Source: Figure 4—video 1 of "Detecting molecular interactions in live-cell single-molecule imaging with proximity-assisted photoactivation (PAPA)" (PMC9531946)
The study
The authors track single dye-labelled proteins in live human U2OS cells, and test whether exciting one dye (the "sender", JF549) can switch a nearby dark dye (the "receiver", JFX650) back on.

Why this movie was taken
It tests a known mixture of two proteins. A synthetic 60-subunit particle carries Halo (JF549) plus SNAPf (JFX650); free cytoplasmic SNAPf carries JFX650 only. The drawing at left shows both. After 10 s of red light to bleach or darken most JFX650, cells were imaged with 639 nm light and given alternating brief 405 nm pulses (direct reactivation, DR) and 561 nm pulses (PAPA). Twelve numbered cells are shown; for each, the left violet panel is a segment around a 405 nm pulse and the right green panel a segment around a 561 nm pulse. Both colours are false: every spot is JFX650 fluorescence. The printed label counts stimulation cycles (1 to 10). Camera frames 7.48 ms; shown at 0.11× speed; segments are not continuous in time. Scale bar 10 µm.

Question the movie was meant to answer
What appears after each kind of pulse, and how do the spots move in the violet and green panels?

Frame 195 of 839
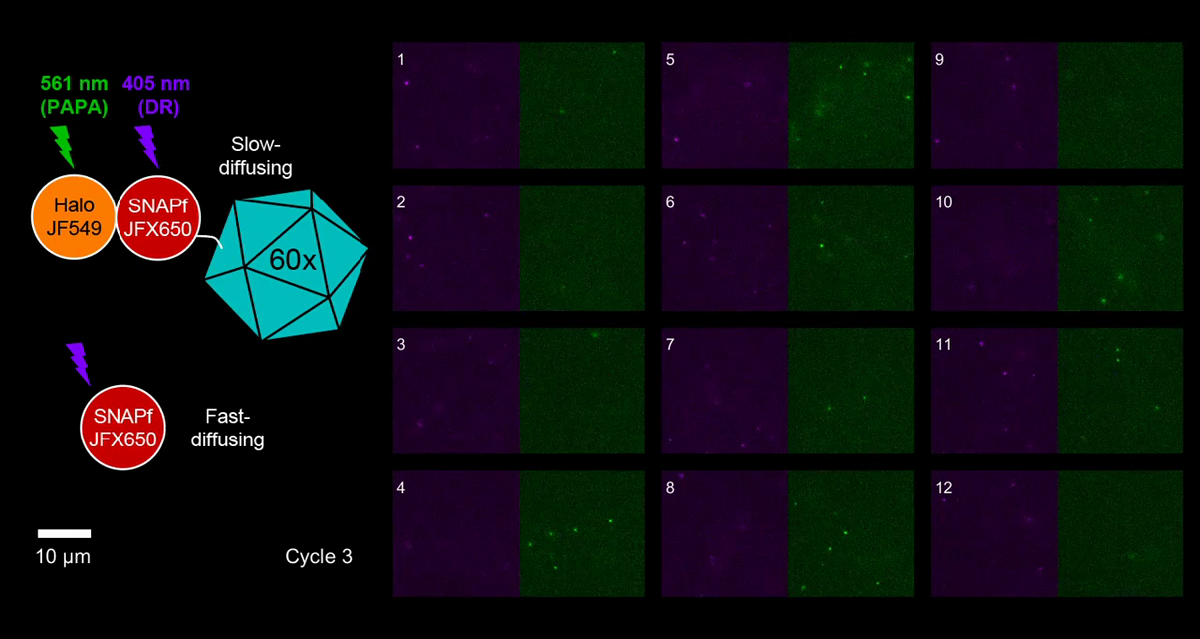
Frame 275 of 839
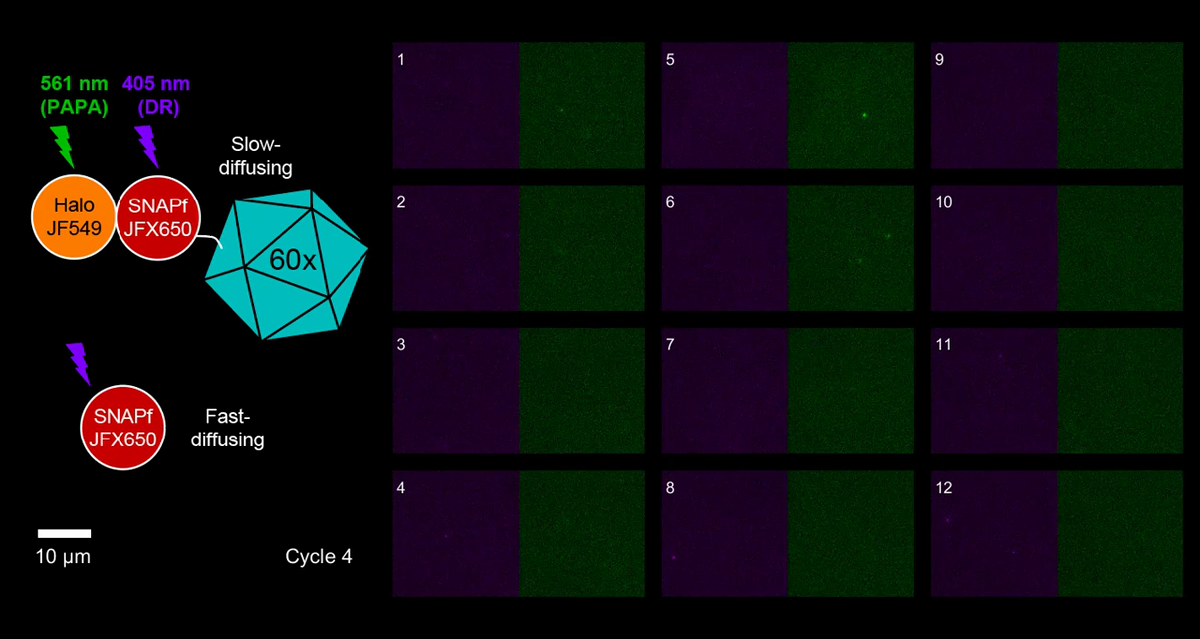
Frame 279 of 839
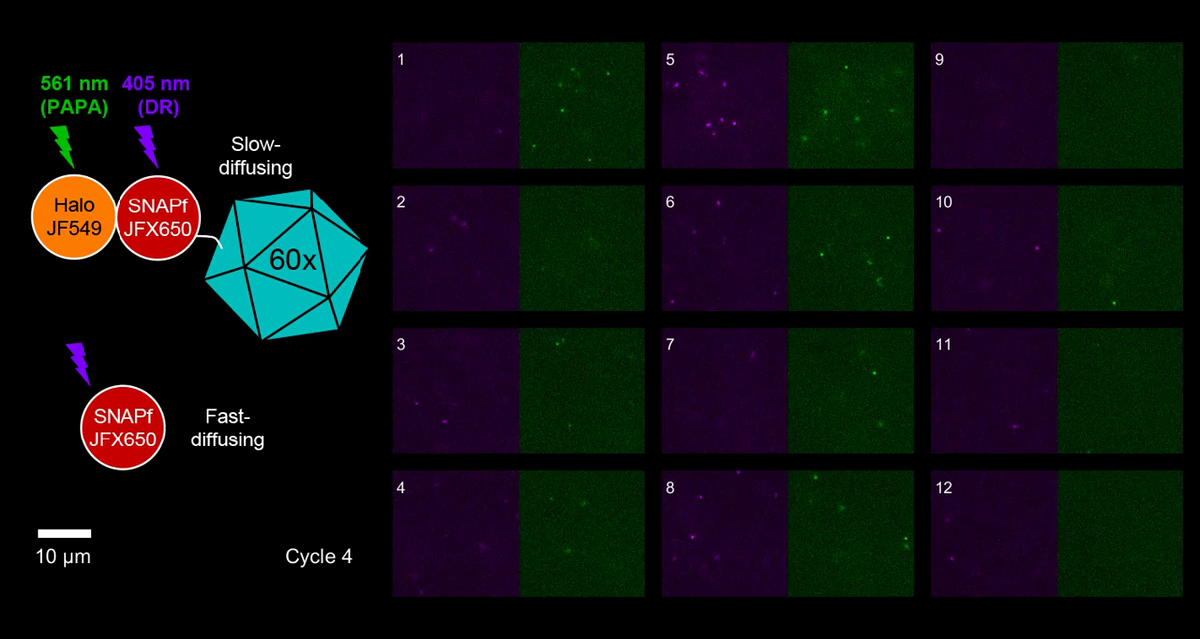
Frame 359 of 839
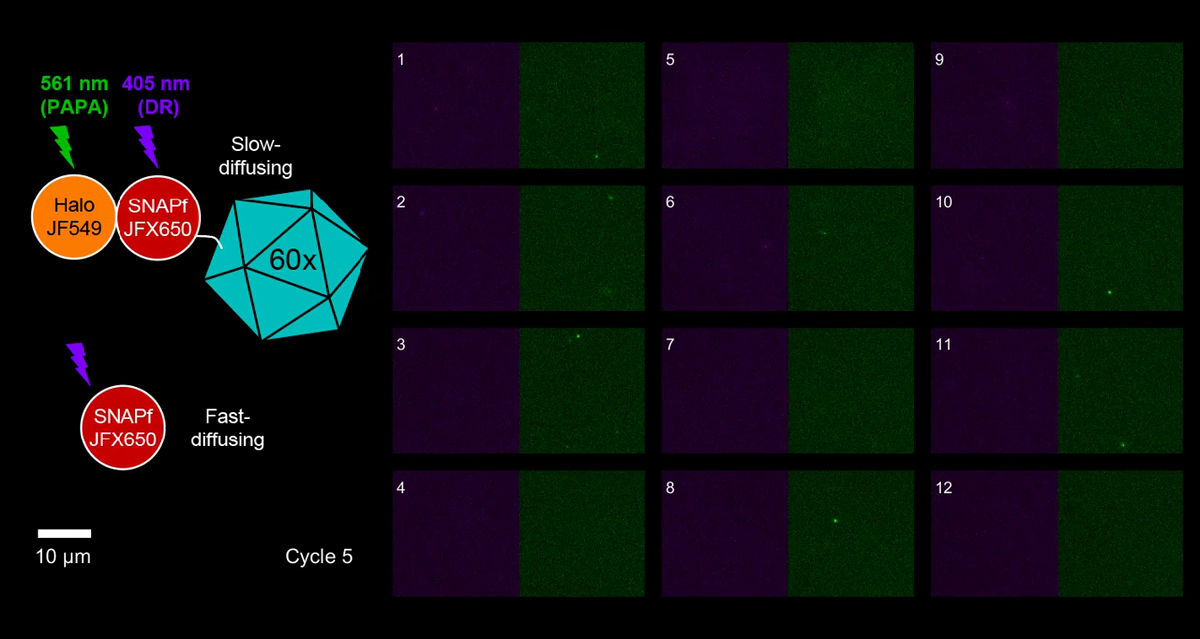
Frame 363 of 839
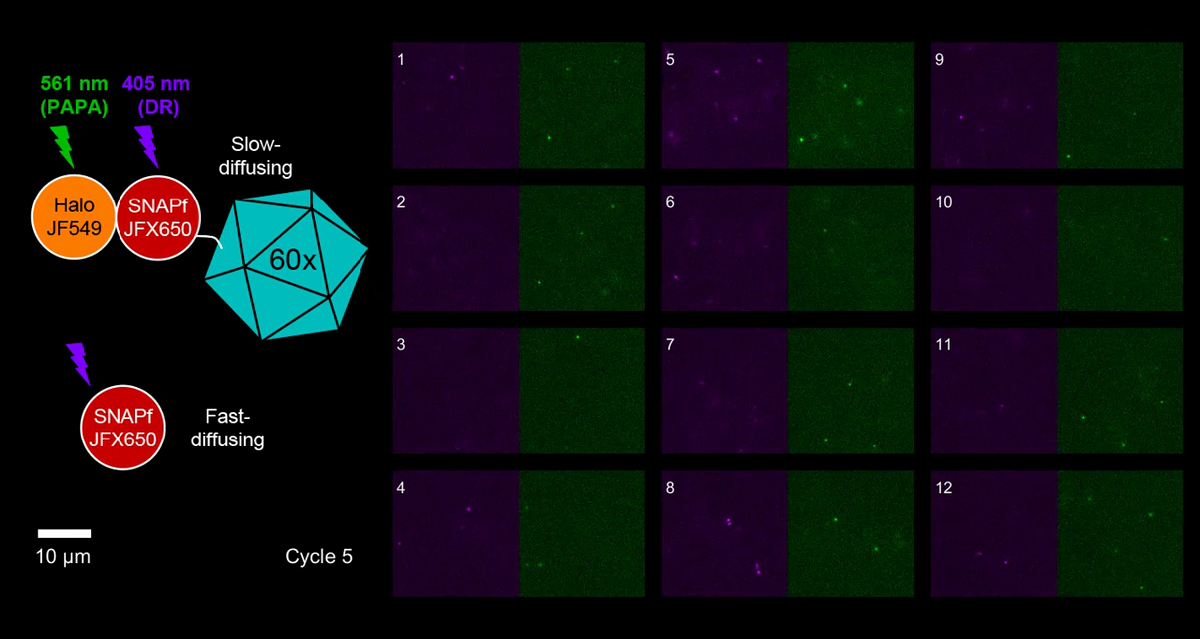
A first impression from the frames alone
Some emitters look too still for a freely diffusing 60-subunit particle, which suggests a third, tethered or immobile population. By eye on the contact sheets, these emitters keep their sites to a few tenths of a micrometre, up to about 0.5 µm in cycle 8, over roughly 0.12-0.21 s. The notes put the longer 561 nm tracks at about 1.2-1.4 µm²/s, which predicts a typical displacement of about 0.8-1 µm in that time. Both pulses reveal such emitters; in cell 10, two directly reactivated spots at 783 are at essentially the same sites at 791 and 815. The notes assign all slow spots to one particle class. Inference: some particles may be trapped by cytoskeleton, membrane or aggregates, or the dye may sit on an immobile object. Picking the stillest tracks by eye exaggerates this.

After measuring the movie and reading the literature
Some large protein particles drift unusually slowly
About one in eleven trackable particles after the green pulse (16 of 181, in 9 of 12 cells) moves at under half the typical rate, but almost none is truly still, and the movie cannot decide between one broad range of speeds and a small extra slow group.

The tests that would decide the cause cannot be run here: 60-mer-only cells tracked one by one, cells without SNAPf pulsed at 561 nm, and cytoskeletal drugs. Neither other movie contains the 60-mer.

What is seen: most of the named spots are slow. Three of the four named examples hold, with D from 0.17 to 0.62 µm²/s against a typical 1.28; the cell 11, cycle 3 pair does not. After the 561 nm pulse, 16 of 181 tracks, in 9 of 12 cells, fall below 0.5. One diffusion coefficient plus localisation error predicts about two. The reader's refutation test therefore does not refute the finding. Spots injected into the real frames show that the method separates immobile, 0.3 and 1.3 µm²/s.

What is not supported: a tethered population. Only 1 of 181 tracks lies below 0.1, and an immobile component takes 0.5% with almost no gain in fit. Four of five slow tracks tested spread as freely as their own D predicts; one, in cell 10, looks confined (p=0.03, uncorrected). None of 34 slow tracks returns to a used site in another cycle, though that test is weak.

A smooth spread of mobilities, partly between cells and partly within them, accounts for most of the data. Its cause is untested; uneven cytoplasm is an inference.

Two results speak against a purely smooth spread. Adding 5% at D=0.31 improves the fit by 4.7 log units, a borderline gain. In short windows after the pulse, 15 and 15 were slow where the spread predicts 6.5 each. The paper's Appendix supplies an ordinary candidate at that speed: SNAP-ligand background at 0.3-0.4 µm²/s, also seen in the sister 60-mer mixture. Slow windows rise from 3 to 15 with the pulse, which suggests some carry the sender dye, but their share of all tracks does not change (3/20 against 15/156, p=0.44), so the two sources cannot be separated.

The paper plots the slow tail (Fig 4k), fits a state at 0.01 and does not discuss it for the 60-mer. The nearest paper opened, PMC10027447, finds far wider spreads for GEM particles in yeast and prefers variable viscosity to mobile plus immobile states. I3-01 nanocages elsewhere move at about 1 µm²/s, with immobile ones pointed out in a legend. What is left as new is the size of this spread in 12 U2OS cells. It is a real but expected slow tail.

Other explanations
1. SNAP-ligand background staining as a distinct slow group (about 20%). For: the paper finds a 0.3-0.4 µm²/s component in cells without SNAPf and in spontaneous tracks of the sister 60-mer mixture; the best extra component here is at 0.31; 3 of 20 pre-pulse windows are already slow, where the log-normal predicts 0.8. Against: slow windows rise from 3 to 15 after 561 nm (p=0.008 on raw counts, not corrected for clustering by cell; 3 cells before, 7 after). But the slow FRACTION does not change (3/20 vs 15/156, Fisher p=0.44), so enrichment by 561 nm is not shown. Whether background answers 561 nm was not measured in the passages read.

2. A distinct slow group of genuine 60-mers, trapped or in larger assemblies (about 15%). For: rise after 561 nm and the 5% component. Against: the same speed as the known background; no marker of assembly.

3. A truly immobile or tethered group, as the reader proposed (about 6%). For: the lower-left spot in cell 10, cycle 10 is more confined than free diffusion (p=0.03, 1 of 5 tested, uncorrected); one 405 nm edge track at the grid minimum. Against: 1 of 181 561 nm tracks below 0.1; all simulated immobile tracks fell at the bottom; 0 of 34 slow tracks (D<0.6) shared a site within 0.6 µm with any other-cycle track, against 11 of 256 for all tracks. The last test is weak.

4. Picking by eye, compression or localisation error (about 4%). Picking explains cell 11 cycle 3. The single D loses at every error from 0.01 to 0.07 µm. Injection followed compression, so it does not test the codec.

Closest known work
Nearest: PMC10027447 (opened, passages). 40 nm GEM particles in fission yeast span 400-fold in D between tracks and 10-fold between cells, and fit heterogeneous viscosity better than mobile plus immobile states; it cites comparable variability in mammalian cells. Same kind of result; different particle and cell.

PMC12148025 (opened): I3-01 60-subunit nanocages in RPE cells, D=1.01±0.21 µm²/s; a legend points out immobile nanocages at 500 ms exposure. Same kind of particle and speed; no slow class fitted in the passages read.

PMC13596430 (opened, passages): GEMs in U2OS, heterogeneous diffusion with local slowing at stress granules. Same cell line; different particle and question.

PMC9531946 (source, opened): this experiment's spectrum and the 0.3-0.4 background.

Left as new: only the track-by-track spread of this 60-mer in 12 U2OS cells and the size of its slow tail (16 of 181).

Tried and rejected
Per-frame Gaussian fitting gave no output, replaced by weighted centroids. Printed cell numbers first appeared as immobile violet tracks and were masked. Rejected: one D for all, one D per cell, larger localisation error. My first claim that the rise after 561 nm shows the slow objects carry both dyes was narrowed: the fraction does not change. Untestable here: background staining pulsed at 561 nm, the 60-mer alone, raw uncompressed data, and co-location with JF549 structures (pulse frames are saturated).

